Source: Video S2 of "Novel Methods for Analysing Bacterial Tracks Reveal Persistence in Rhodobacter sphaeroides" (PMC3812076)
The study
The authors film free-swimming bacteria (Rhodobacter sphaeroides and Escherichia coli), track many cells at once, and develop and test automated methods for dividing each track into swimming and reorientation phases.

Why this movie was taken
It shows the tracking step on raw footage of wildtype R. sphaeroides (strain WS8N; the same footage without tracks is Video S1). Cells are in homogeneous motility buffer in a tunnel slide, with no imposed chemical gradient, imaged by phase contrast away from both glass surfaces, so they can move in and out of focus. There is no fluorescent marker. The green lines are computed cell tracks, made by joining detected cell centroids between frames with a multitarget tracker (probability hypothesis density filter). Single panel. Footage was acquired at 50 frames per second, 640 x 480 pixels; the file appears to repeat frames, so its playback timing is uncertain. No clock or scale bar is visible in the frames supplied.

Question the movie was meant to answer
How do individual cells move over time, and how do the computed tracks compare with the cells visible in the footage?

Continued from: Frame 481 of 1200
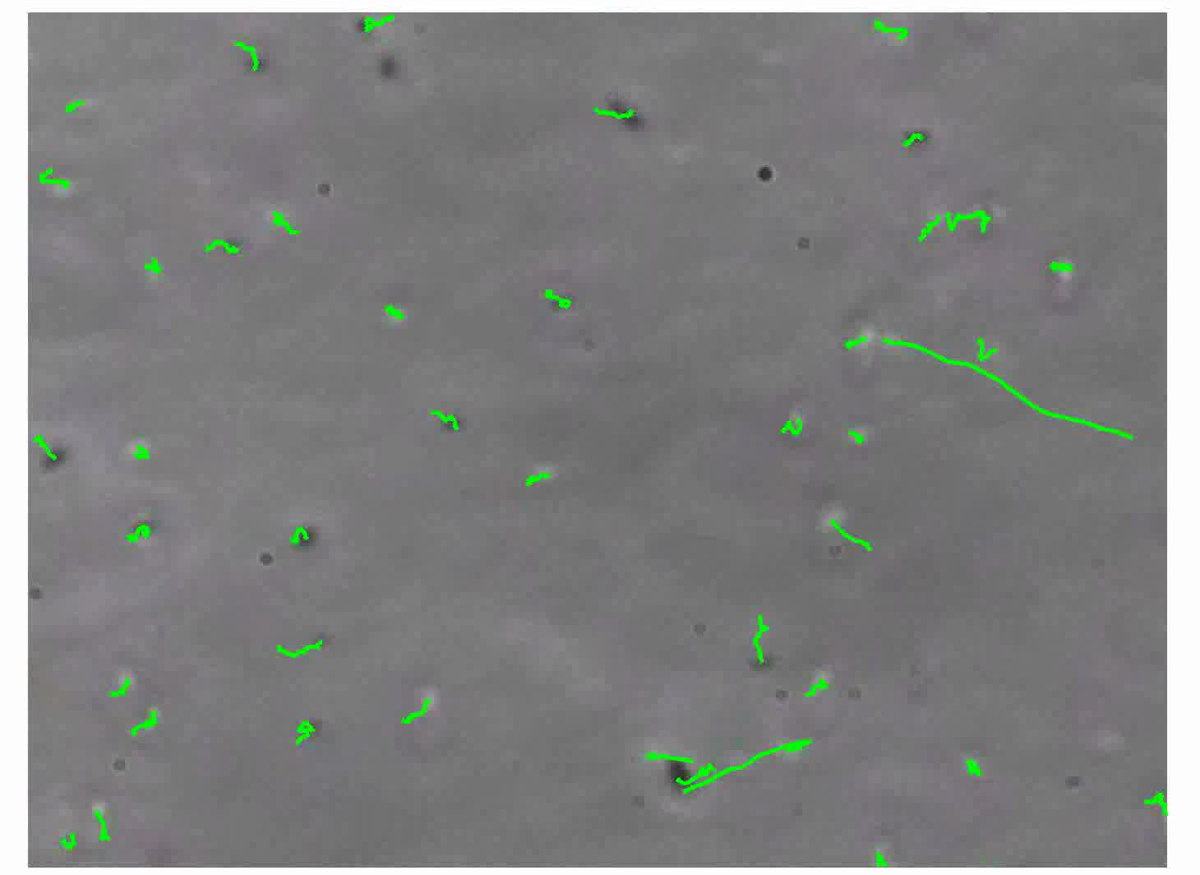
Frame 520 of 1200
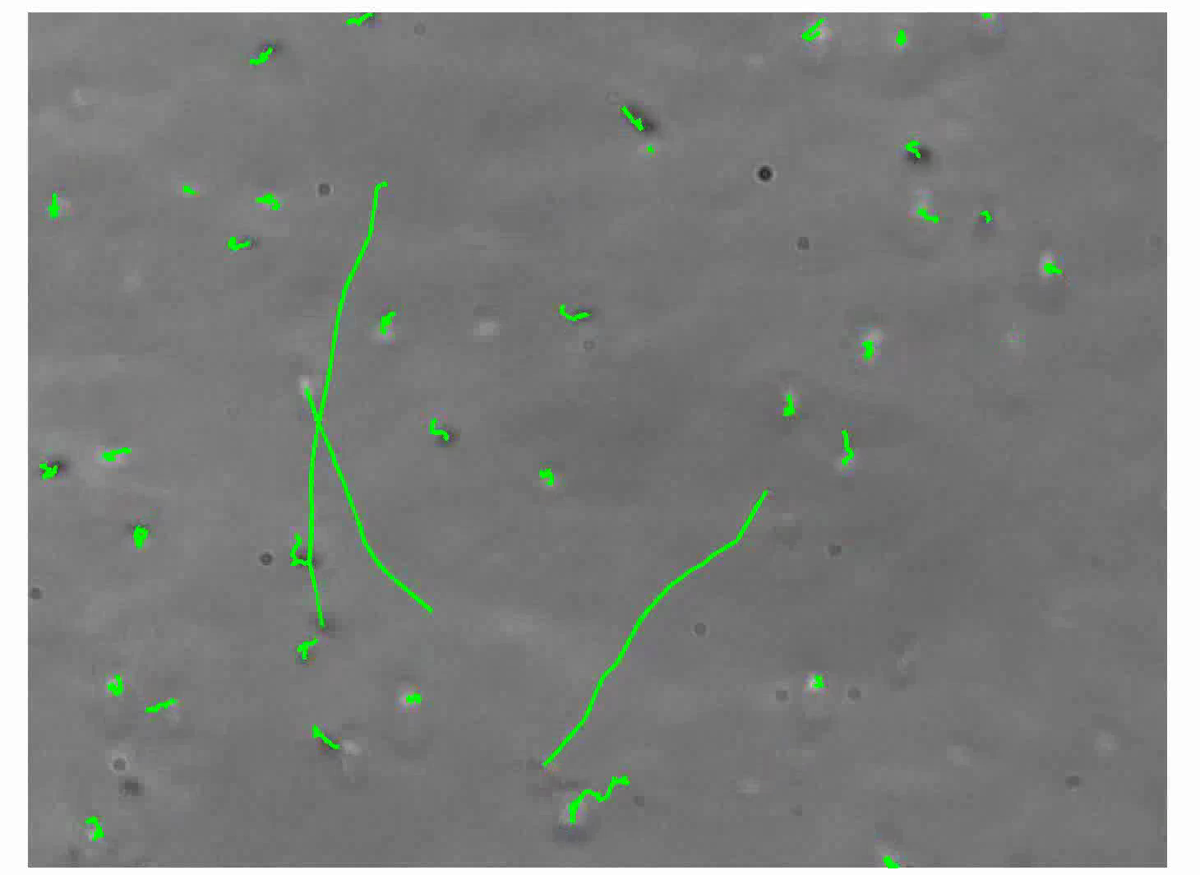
Propulsion is now strong in three cells, one of which reorients sharply. The bright cell moving up and left slowed, then its track turned through close to a right angle and sped toward lower left behind a dark cell. A brief motor stop with body rotation would explain this, and passage through focus could explain the bright-to-dark change, though the tracker may have picked up a different swimmer at the corner. The resumed run bends gently and was faster than the approach.

A dark swimmer descending from the upper edge also slowed briefly before regaining speed, keeping nearly the same heading. It was untracked until that slow phase. A bright swimmer meanwhile curved upward across its path; the two passed the crossing at different times, so both identities held.

The right-hand runner has stalled into a knot, consistent with motor stopping. The slow, wiggly swimmer still creeps toward lower left, while jittering cells no longer share an obvious drift.

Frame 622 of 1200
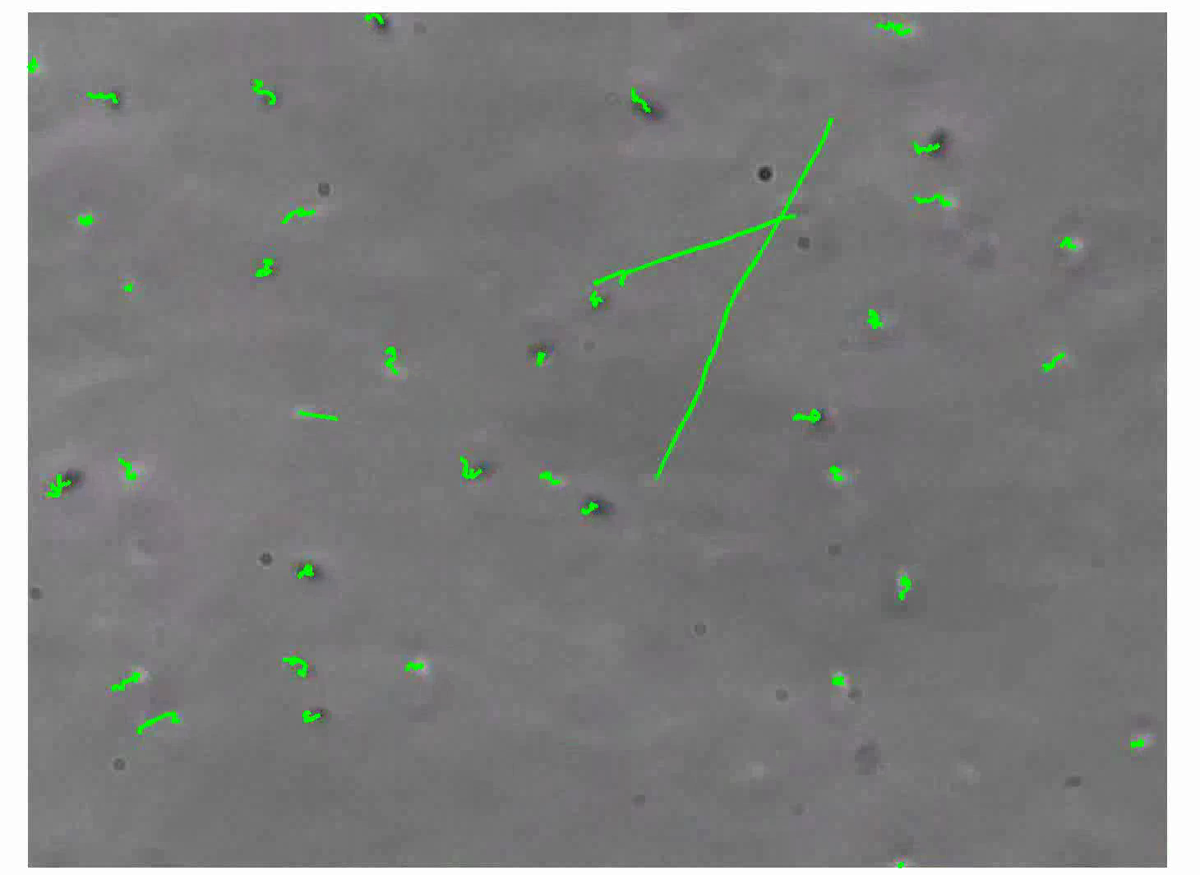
Motor stops give way to renewed thrust in several cells. A bright swimmer ran down to mid-field, untracked, and sat beside a dark neighbour for about a quarter of this interval. It then ran toward lower right, about 70° from its first heading, passed a bright jitterer, darkened, halted and now jitters. Some jitterers are therefore paused swimmers, not non-motile cells.

The dark swimmer that had descended from the upper edge halted beside a jittering neighbour, then raced off at roughly a right angle toward the right and was lost. Its track became joined to the neighbour's, so the stop's path is unreliable.

Another dark runner came down from the upper edge and stalled beside a second cell. A visible dark cell then ran from there toward the upper right, so at least one of the pair restarted, though it is fading. A faint swimmer crosses that path on a gently bending run without a visible pause.

The slow, wiggly swimmer sat near the lower edge, then moved off about twice as fast as before and left the field there. Its thrust is thus variable, not fixed. Jitterers again mostly drift rightward past fixed debris.

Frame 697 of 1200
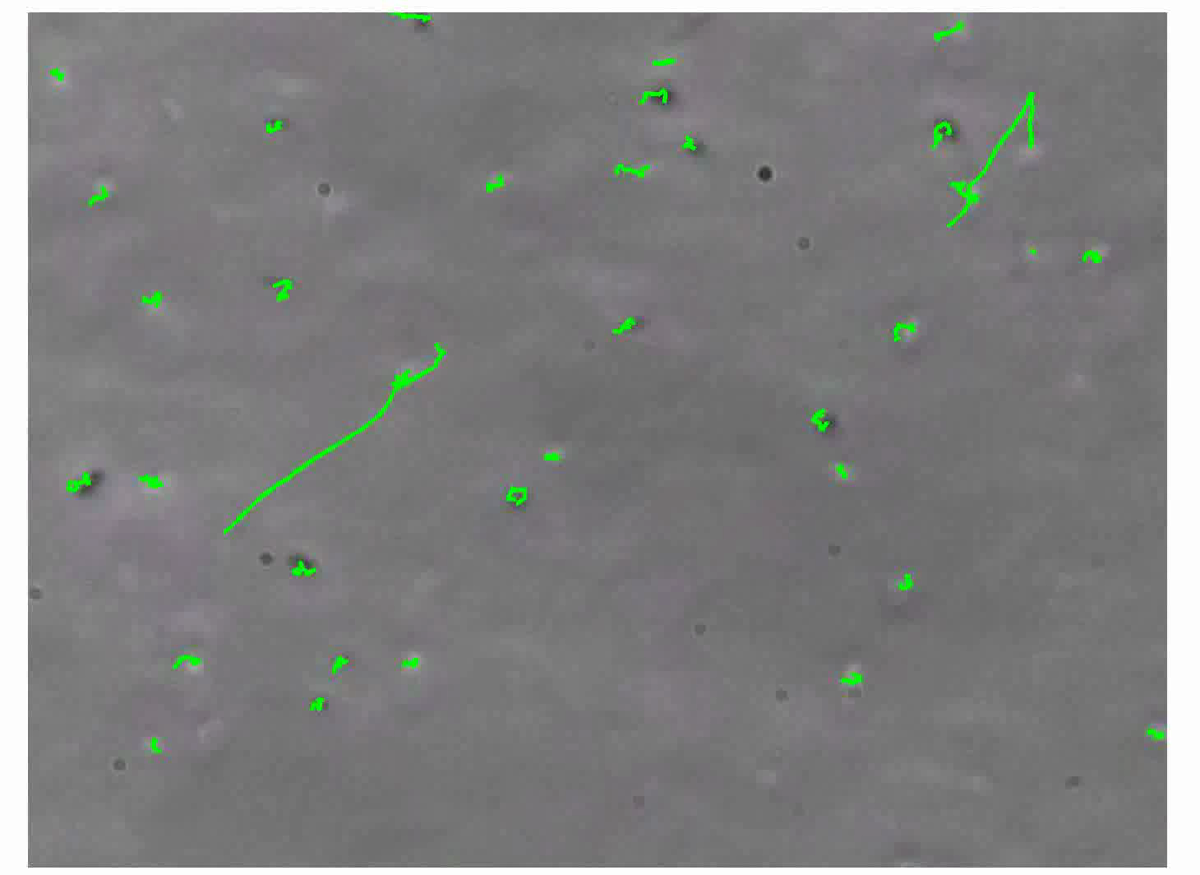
Repeated motor stops are turning cells sharply. The new bright swimmer beside the upper debris spot ran up and left, paused for about ten frames, turned by roughly a right angle and headed toward lower left, and its thrust must have returned quickly. It then ran on past a jittering cell at mid-left on much the same heading. The track was broken there and restarted from the jitterer's position, but that cell stayed behind and the runner shows no stop, so the knot at the start of the new track is a false link.

At right, a faint swimmer became bright while running past two jittering cells toward the upper right. It then doubled back sharply and has gone only a short way since, probably after a brief motor stop.

The cell that had restarted in the upper middle ran on, passed a bright jitterer further right and was lost, so that restart was real. Near the upper middle, a straight jump from beside a dark jitterer to the first swimmer's path is probably a false link. Jitterers still mostly drift slightly rightward.

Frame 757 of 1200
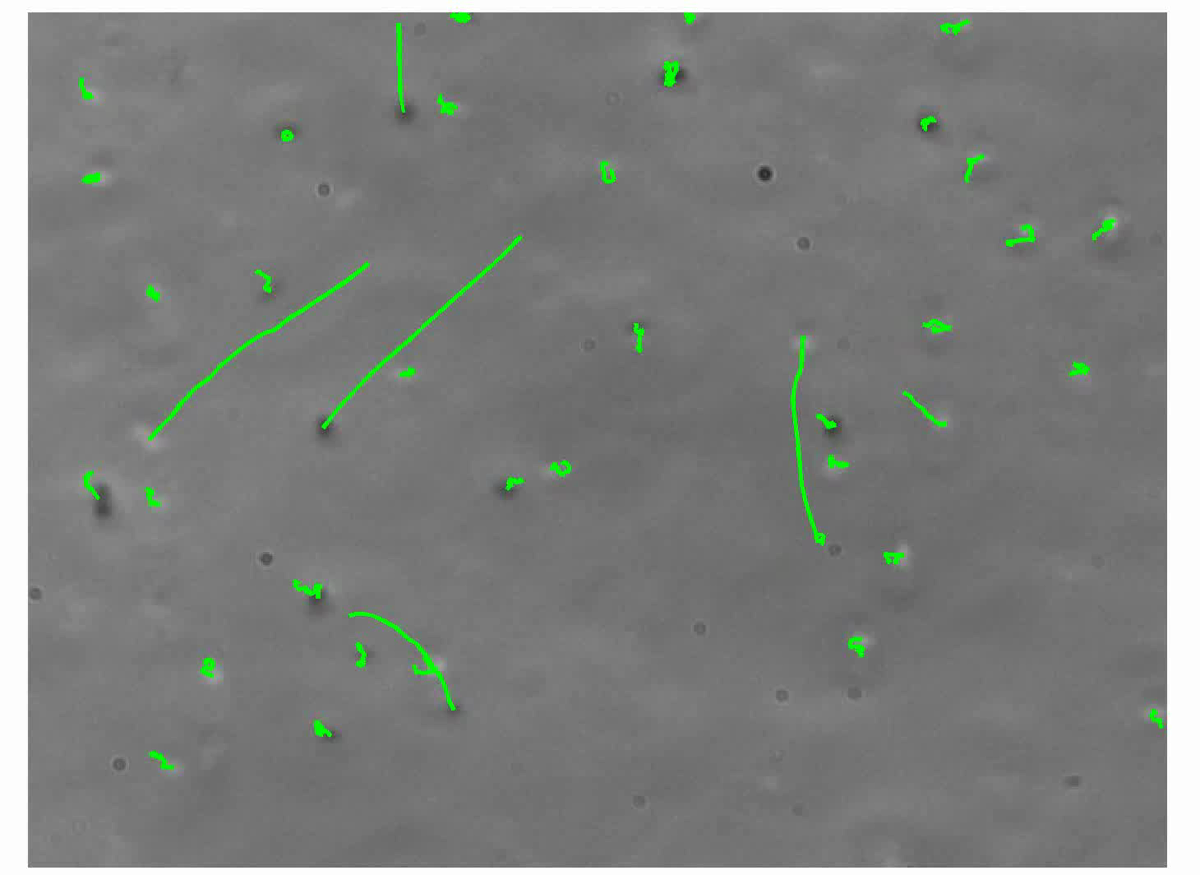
Many cells are running at once, and one shows a clear run, stop and moderate turn. Right of mid-field, a bright cell ended a short run toward upper right, sat in a tight knot, then swam upward on a gently bending path about 60° from its first heading. Its motor probably stopped and restarted with the body turned.

Other cells show sustained thrust. A bright runner entered at upper right and swept down and left past several jittering cells without a visible pause before being lost. Two cells, one bright and one dark, then ran toward lower left in parallel, and a dark cell curved tightly past a jittering one. That smooth arc needs no motor stop; rotational diffusion or hydrodynamic torque could bend it. The swimmer that had run past the mid-left jitterer kept going on a smooth path toward lower left. Meanwhile, an upper-left swimmer stalled, and a dark jitterer near the upper middle probably restarted before being lost.

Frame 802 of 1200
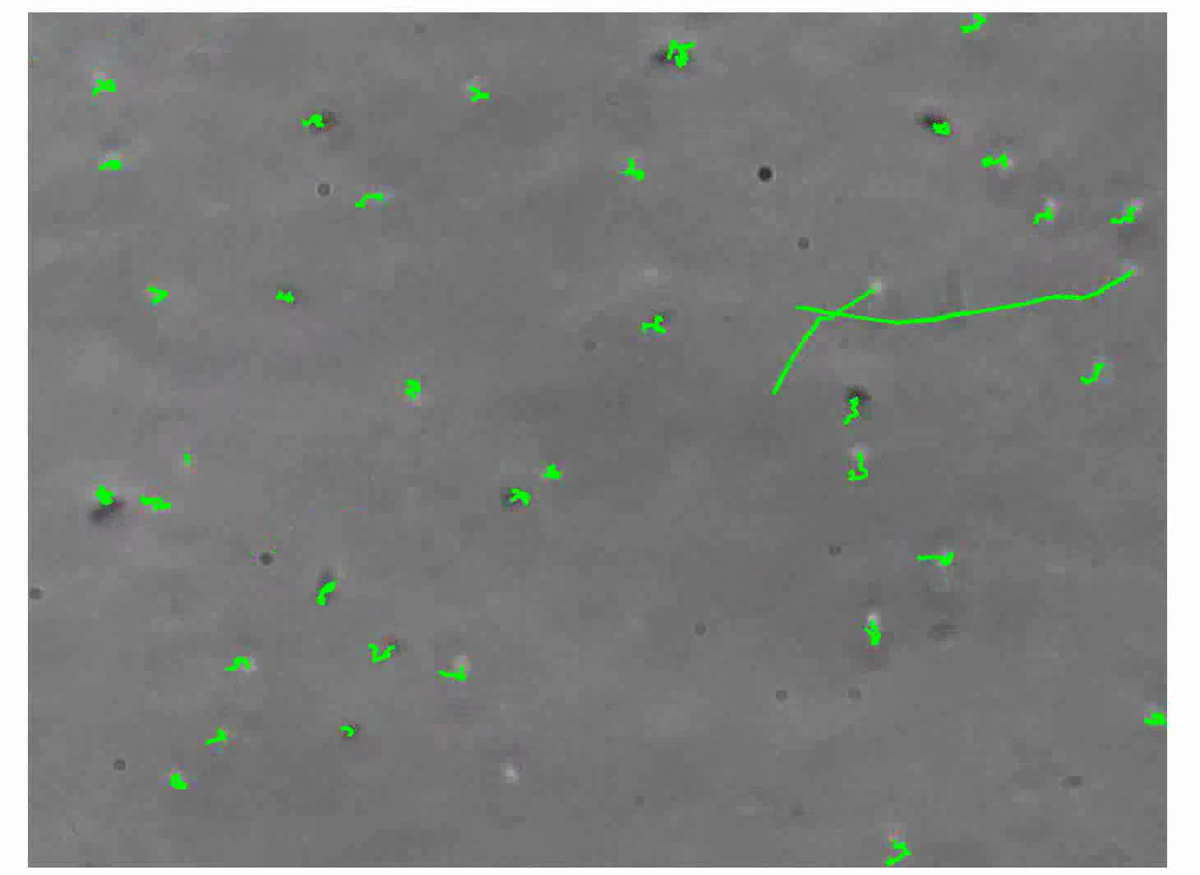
Motors are switching on and off on the right side, while elsewhere sustained thrust clears most of the runners from the field. The cell that had swum upward stalled and stayed put for much of the interval, consistent with a motor stop. Its fate is unclear: one track briefly led away to the left, then a bright cell passed the spot toward upper right. To its right, a bright cell that had barely moved ran downward and probably stalled or slowed past a jitterer, where tracking failed.

The long rightward track probably joins two cells. Its fast runner reached a bright jitterer, which then vanished from its place, and the track continued at about half the speed. The neighbour had probably restarted and taken over the label.

Of the two parallel runners, the bright one left at the left edge and the dark one was lost; the straight descending one was lost too, and the curving one left at the bottom, all without a visible pause. The descending cell bent only slightly beside a jitterer. A new runner curved up from the lower left toward mid-field. Jitterers again drift mostly rightward past fixed debris.

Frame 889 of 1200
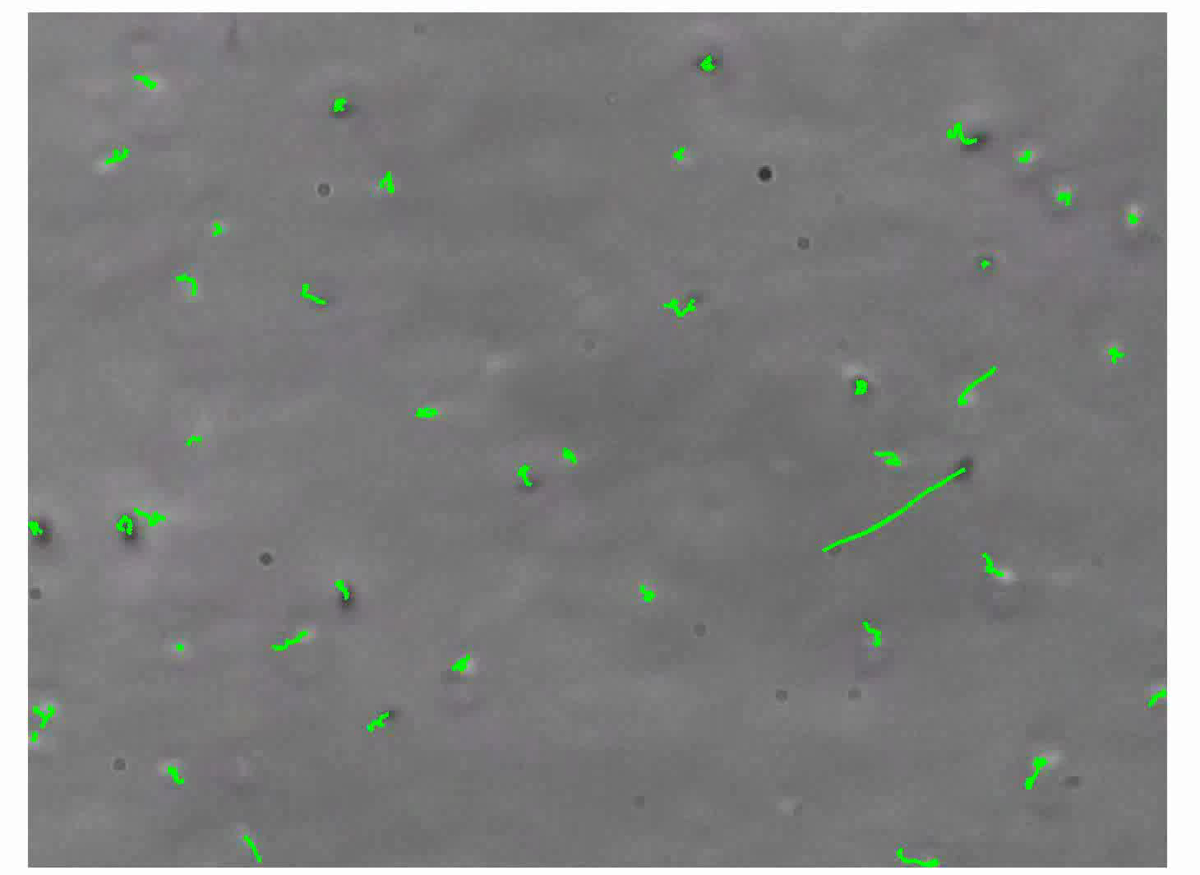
Sustained thrust carries several cells across the focal layer, and two of them then stop. A bright cell entered at the right edge and swam straight toward lower left. It then halted near the lower right and slipped back slightly while its tail shortened, as expected if its motor stopped, leaving it to fluid drift and Brownian motion. It has not restarted.

Right of mid-field, a second bright cell ran rightward on a curved path, darkened as it passed just below a jittering cell, and halted beyond it, where tracking failed. Another bright cell appeared behind it and ran off untracked toward upper right.

The upper-right runner from the last note sped nearly straight past a jittering cell, changed from bright to dark, probably by moving in depth, and was lost. A cell entering from the lower edge curved gently rightward before being lost, without a visible pause. A newly tracked dark cell is now running toward upper right; where that run began is uncertain. Near the upper edge, a blurred cell crept slowly, probably drifting into focus, before gaining a track. Most jitterers again shifted rightward.

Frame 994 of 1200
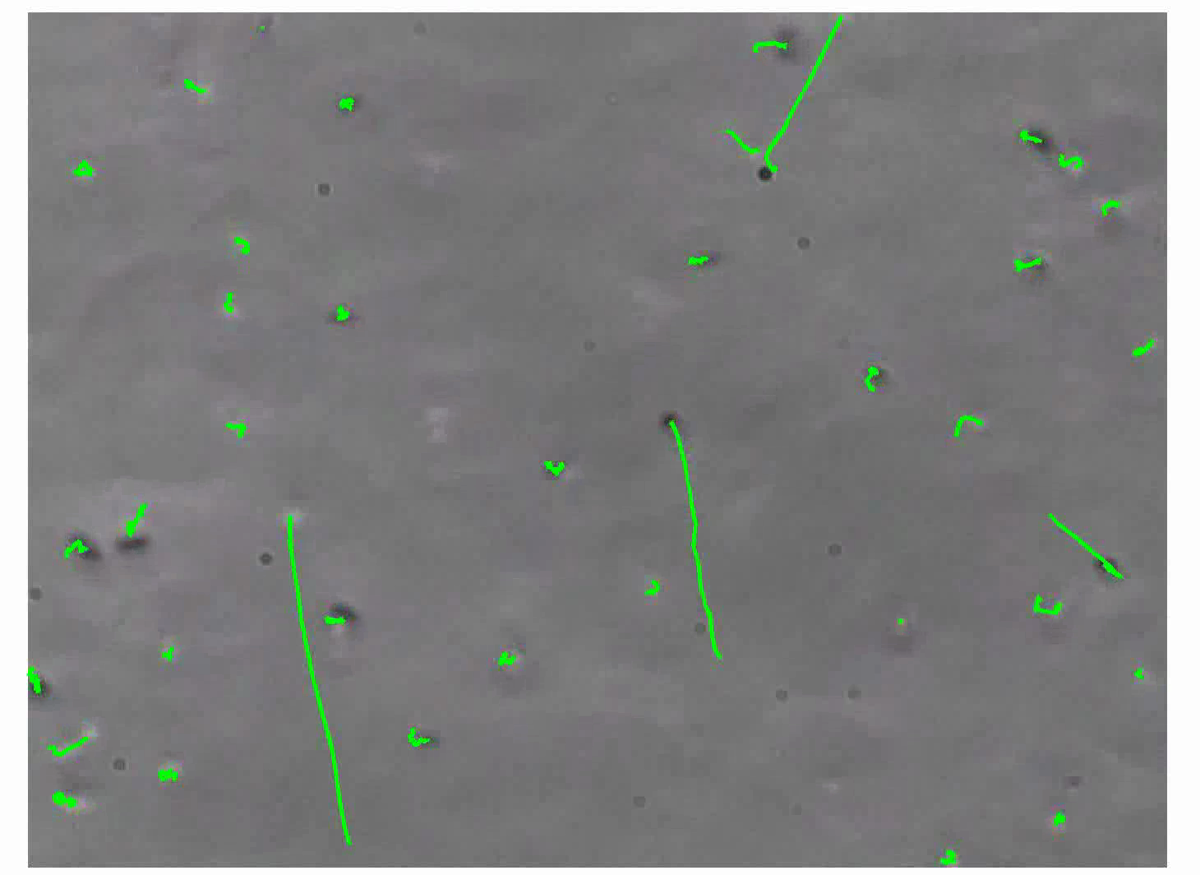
Brief motor stops turn cells by very different amounts. One swimmer ran up and left from the lower edge, hooked through about 100° at mid-field within under ten frames, then sped off toward upper right. Beside the upper debris it stalled for about a dozen frames, then ran on to the upper edge only some 20° off its earlier heading, under a new track. The longer stop gave the smaller turn, so stop length alone does not set it. A bright right-hand cell also doubled back and ran to the right edge, where its track tangled with a jitterer's.

Near the lower left, a cell curved in from the bottom, slowed and now jitters, consistent with its motor stopping. The swimmer that had halted at lower right soon lost its track; a faint cell jitters nearby later, but its identity is open.

A dark cell raced down through mid-field and was lost near the bottom. The track heading upward there belongs to another swimmer, a bright cell already climbing alongside while the dark one descended. A bright lower-left cell swims upward without a visible pause. Jitterers mostly drift rightward.

